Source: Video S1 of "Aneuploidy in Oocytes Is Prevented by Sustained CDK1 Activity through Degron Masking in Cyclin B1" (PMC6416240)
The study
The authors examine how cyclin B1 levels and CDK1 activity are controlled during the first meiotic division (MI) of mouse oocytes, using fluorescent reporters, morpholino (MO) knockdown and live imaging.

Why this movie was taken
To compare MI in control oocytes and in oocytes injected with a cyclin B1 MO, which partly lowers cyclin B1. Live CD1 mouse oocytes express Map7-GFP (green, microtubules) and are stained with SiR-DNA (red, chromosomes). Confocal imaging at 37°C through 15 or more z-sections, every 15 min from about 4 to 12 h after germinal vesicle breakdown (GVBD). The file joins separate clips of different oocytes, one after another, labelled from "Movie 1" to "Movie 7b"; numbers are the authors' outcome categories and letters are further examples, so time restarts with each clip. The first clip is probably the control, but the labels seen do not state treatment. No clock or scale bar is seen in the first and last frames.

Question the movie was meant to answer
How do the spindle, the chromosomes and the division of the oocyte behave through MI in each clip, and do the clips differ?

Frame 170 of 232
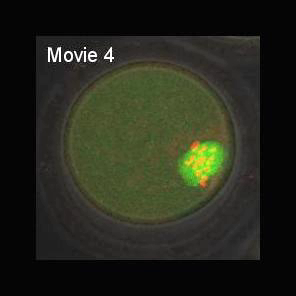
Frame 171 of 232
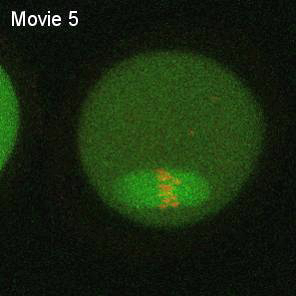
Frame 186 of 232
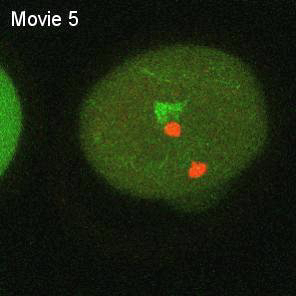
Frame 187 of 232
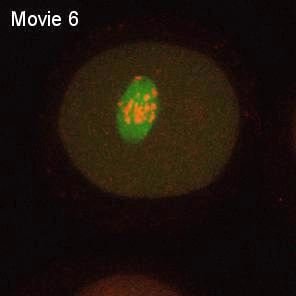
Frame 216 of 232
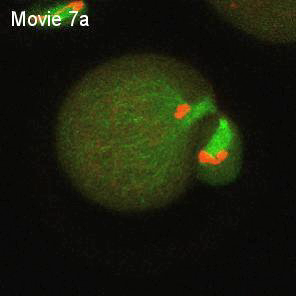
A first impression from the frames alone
Cytoplasmic exit without homologue separation: one chromatin mass is drawn through the neck. Seen: the bivalents gather near the cortex (192). Later the chromatin is a continuous streak with swollen ends spanning a narrow protrusion, with almost no spindle Map7 left (199). Map7 foci fill the egg and its outline is smaller. Notes place asters before any separation. Established: CDK1 inactivation while securin remains gives protrusion with chromosomes trapped in the furrow [PMC6168559]. Inference: scarce cyclin B1 may let CDK1 fall below the exit threshold before separase is released, uncoupling the two anaphase outputs.

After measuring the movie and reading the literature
Egg divides across chromosomes that have not separated
In one mouse egg, shown by the authors as an example of reduced cyclin B1, the cell pushes out a small protrusion while its chromosomes are still one clump, and the clump is drawn out through the neck; the source paper already reports this as its 'cut' phenotype.

The decisive tests cannot be run: no separase, securin or CDK1 sensor and no chromosome spread exists for this cell. The one indirect test, mean securin in Figure S6D, went against the reader's cause.

The observation holds, in one cell. The chromosomes of Movie 6 form a plate near the cortex, and a protrusion then grows while they are still one mass, at their most compact (24 pixels). They are next pulled out to 65 pixels as two lobes joined by a thread. This is 1 of 10 dividing clips. In the other nine the chromatin is already parting when a protrusion or furrow is seen. The thread is faint: it joins the lobes in all three frames at thresholds of 90-100, but breaks at 110-120.

Spindle Map7 signal around the chromatin almost vanishes, from 1952 to 43 pixels, although Movie 5 also loses most of its signal. The egg outline shrinks by 17-22%, with a change of shape. Asters precede chromatin parting in 2 of 10 dividing clips, this one and Movie 3b. They fit an early CDK1 fall, but 3b then segregates, so they do not show uncoupling.

The finding is the authors' own. Figure 6 and the Video S1 legend name 'Phenotype 6: "cut" phenotype; cytokinesis takes place over unseparated chromosomes'. Figure 6B appears to show this oocyte, and the class is about 7% of the morpholino bar and absent from the control bar. Figure S7 adds nothing on cut cells.

The reader adds that CDK1 may fall before separase is released. A precedent exists: CDK1 inhibition with securin stable gives protrusion with chromosomes trapped in the furrow (PMC6168559). In morpholino oocytes CDK1 does fall early. But mean securin-V is mostly gone before their mean time of polar body extrusion. This is a reporter in other cells, so it weakens the idea without excluding it; I give it about 15%.

The broader account is a premature exit in which the furrow met homologues still at least partly joined, about 60%, inferred. The main rival, about 27%, is homologues released but not parted by a failing spindle, leaving a bridge; the two near-equal lobes and weak thread fit it. Deterioration of the cell may add to either. The phenotype is real and already published. Only the untested order of CDK1 loss and separase release in this cell remains open.

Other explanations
1) Homologues were released but the failing spindle could not part them, leaving a bridge; about 27%. For: two near-equal lobes at 198-199, thread lost at thresholds 110-120, spindle signal collapsing, mean securin lost early. Against: most compact at 195 with no parted sets; Movie 5 also loses most spindle signal yet had parted its chromatin first. Not separable here without spreads or a separase sensor. 2) Oocyte damage or death as the sole cause; about 10%. For: outline -17 to -22%, granular foci, ragged shoulders, one cell. Against: ordered sequence of asters, protrusion and neck; blebbing is common in MO oocytes. No viability test exists. It may be superimposed. 3) Two masses overlapping in projection; about 3%. Against: compact for two frames, then lengthens steadily along the protrusion axis.

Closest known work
PMC6416240 (opened): reports this cell as a cut phenotype; nothing is left as new in the observation. Nearest outside it, PMC6168559 (opened): CDK1 inhibition at 4 h post-GVBD, or after APCIN/MG132, gives protrusion with chromosomes trapped in the cleavage furrow because securin is stable. Same: protrusion over unsegregated chromatin. Differs: drug-imposed CDK1 loss with securin kept, whereas MO oocytes lose mean securin early. Left as new: only the untested order of CDK1 loss and separase release in this cell. PMC8280194 (passages): securin and cyclin B1-CDK1 inhibit separase redundantly in MI; no matching division in the passages read. PMC9295060 (passages): failed homologue separation with few polar bodies, an arrest. PMC12017502 (word search): no cut case in the returned passages.

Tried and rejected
Asters as proof of uncoupling: rejected, because 1 of the 2 clips with early asters (3b) segregates; but they are rare (2 of 10 dividing clips), so they stay as weak support for early CDK1 loss. My first whole-frame spindle count (379 px at 199) was wrong, because cytoplasmic foci entered it; a count restricted to the chromatin's surroundings gives 43 px. 'Continuous at any threshold': rejected. Shrinkage as a threshold effect: persists at two thresholds, but a shape change is not excluded. Movie 2 outline at the lower threshold (47,304 px at frame 50) was not used: implausibly large and probably includes glow or the neighbouring egg. Automated aster and outline values for brightfield clips 1, 3c, 3d and 4 were discarded because the cell mask fails; asters there were judged by eye. Duplicate frames: none. Searches returned nothing closer than PMC6168559.

